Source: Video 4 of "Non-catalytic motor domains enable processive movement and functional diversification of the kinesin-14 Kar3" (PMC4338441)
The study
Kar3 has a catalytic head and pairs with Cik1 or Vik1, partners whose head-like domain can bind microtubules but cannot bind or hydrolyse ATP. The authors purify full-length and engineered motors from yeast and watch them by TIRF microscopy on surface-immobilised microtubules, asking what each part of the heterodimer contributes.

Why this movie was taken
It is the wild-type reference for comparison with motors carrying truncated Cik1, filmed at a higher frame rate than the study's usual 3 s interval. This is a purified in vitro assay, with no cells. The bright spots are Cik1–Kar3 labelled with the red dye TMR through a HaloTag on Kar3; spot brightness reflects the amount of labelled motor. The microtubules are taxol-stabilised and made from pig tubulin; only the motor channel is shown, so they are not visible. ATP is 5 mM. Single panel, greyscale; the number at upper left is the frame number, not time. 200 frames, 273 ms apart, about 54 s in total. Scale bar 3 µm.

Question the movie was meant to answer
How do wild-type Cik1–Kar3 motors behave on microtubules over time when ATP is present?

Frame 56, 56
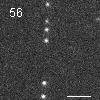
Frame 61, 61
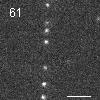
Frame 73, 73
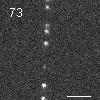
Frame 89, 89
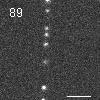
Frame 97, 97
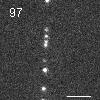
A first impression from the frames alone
On the same stretch of microtubule, a bright motor spot walks at about half the speed of a dim one. Seen: by eye, the dimmer arrival covers roughly 0.9 µm in about 10 s (frames 52-89, near 90 nm/s). The much brighter rear-edge spot later covers nearly the same stretch, about 0.8 µm, in about 17 s (frames 137-200, near 50 nm/s), with stalls and bursts. Sharing the track largely removes lattice differences from the comparison, which makes it stronger than the overall brightness trend. Inference: several Cik1-Kar3 heterodimers in one spot may drag on each other, because each Cik1 head can hold the track without hydrolysing ATP. Teams of this motor would then gain retention and lose speed. It is one pair of spots at different times, so chance differences between molecules remain possible.

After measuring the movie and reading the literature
Bright motor spot slower in one pair
On one stretch of microtubule a bright yeast Kar3 motor spot moved at about 0.6 times the speed of a dimmer one, but a second movie shows no link between brightness and speed in 39 moving spots, and the authors' own measurements by team size show at most a slight slowing, so a large slowdown of motor teams is not established.

The pair of spots described by the first reader is real, but it is one pair. On the same 0.7-0.8 µm of track, the dim arrival moved at 85 nm/s and the later bright spot at 51 nm/s, a ratio of 0.60. The bright spot was at least twice as bright, with a saturated centre. It stalled and burst, between 27 and 233 nm/s over short stretches, while its brightness hardly changed. Drift and repeated frames do not explain the difference.

Two results within this movie favour the reader. Brighter spots were slower over 14 tracks (rho -0.60, p 0.02), and the brighter was slower in 26 of 31 clean comparisons that left out the pair, although these reuse a few tracks. I also had to withdraw an argument of my own. Large speed changes within one spot seemed common, but disappeared, 0 of 13 over matched distances, when two tracks made of overlapping spots were removed. The trend itself is fragile: without the pair p is 0.08 over 12 tracks. The fastest dim spots lie in one region of the track, where other spots also speed up.

Outside this movie the link is not seen. In Video 1, tracked to 84 ± 23 nm/s against the published 77 ± 23, 39 moving spots showed no relation (rho +0.12; tertiles 81, 86, 86 nm/s). A simulated exponent of -0.3 would have been found in 92% of runs. On shared paths the brighter spot was slower in 25 of 44 pairs, with a median ratio of 0.90, which leaves room for a slight slowing. Of 8 pairs at least 2-fold apart in brightness, none reached 0.6. Video 2 has too few tracks. Two spots drawn from the published distribution give this ratio in this direction 13% of the time.

The source paper had already measured this with calibrated brightness. Velocity is called largely independent of team size; the plot shows about 50, 50, 44 and 44 nm/s for one to four heterodimers, with run length rising. Its model includes motors pulling on one another and keeps the mean speed. One gliding panel is slower at high motor density, 121 against 182 nm/s, in another geometry.

The observation is confirmed. Ordinary differences between spots are the most likely explanation (about 60%), with a slight true slowing next (about 20%). Motor number and drag were not tested here. The retention half of the reader's idea is in the paper; a halving of speed is not supported.

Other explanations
1. A small real slowdown with team size (about 50 to 44 nm/s in the authors' plot) plus chance, about 20%. For: in Video 1 shared-path pairs the median bright/dim speed was 0.90 (44 pairs) and 0.85 (18 pairs at least 1.5-fold apart in brightness), close to 44/50. Against: the brighter was slower in only 25 of 44 and 11 of 18, and error bars in the plot overlap.
2. Strong mutual drag in multi-motor spots, about 10%. For: this movie's trend. Against; of 8 Video 1 pairs at least 2-fold apart in brightness, 0 had a ratio at or below 0.6 (2 of 18 at 1.5-fold). Track 6 moved faster after a second spot joined it, but it is an unresolved composite.
3. Selection, position on the track, dye labelling, height above the glass, or a change between passes, about 10% together. Slow spots have more time to collect arrivals (one nearly doubled in brightness near frame 190). Not excluded.
Drift, duplicated frames and tracking error do not explain the pair.
Missing tests: calibrated motor number (saturation prevents it here) and motors joined in known numbers.

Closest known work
PMC4338441 (source, opened) is the nearest: same motor and assay, brightness-calibrated teams. Same: longer runs in larger teams, and modelled mutual drag. Differs: mean speed falls by at most about 12%, not by half. What is left as new is only one matched pair and a trend in one movie.
PMC6037785 (passages opened): human HSET; moving particles about 3-4 times brighter than single motors; no speed-brightness relation in the passages read.
PMC10281266 (passages opened): Kar3-Cik1 in lysates, minus-end speed 0.64 µm/min; no team-size comparison in the passages read.
PMC5992172 and PMC9212169 (abstracts only): Ncd tail slippage lowers speed; simulated interference in kinesin-1 teams.

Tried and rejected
Withdrawn: the claim that one spot commonly varies 1.7-fold, which depended on composite tracks 5 and 6 (a check against). Simple 2D tracking failed for crowded spots and was replaced by multi-peak 1D tracking. A within-track brightness test (rho -0.38, p 0.04) went against my reading but uses dependent windows and the composites. Among 7 long tracks without composites rho is -0.57, p 0.18; among 7 long tracks without the pair, -0.43, p 0.34. Step calibration was not possible because bright spots saturate.

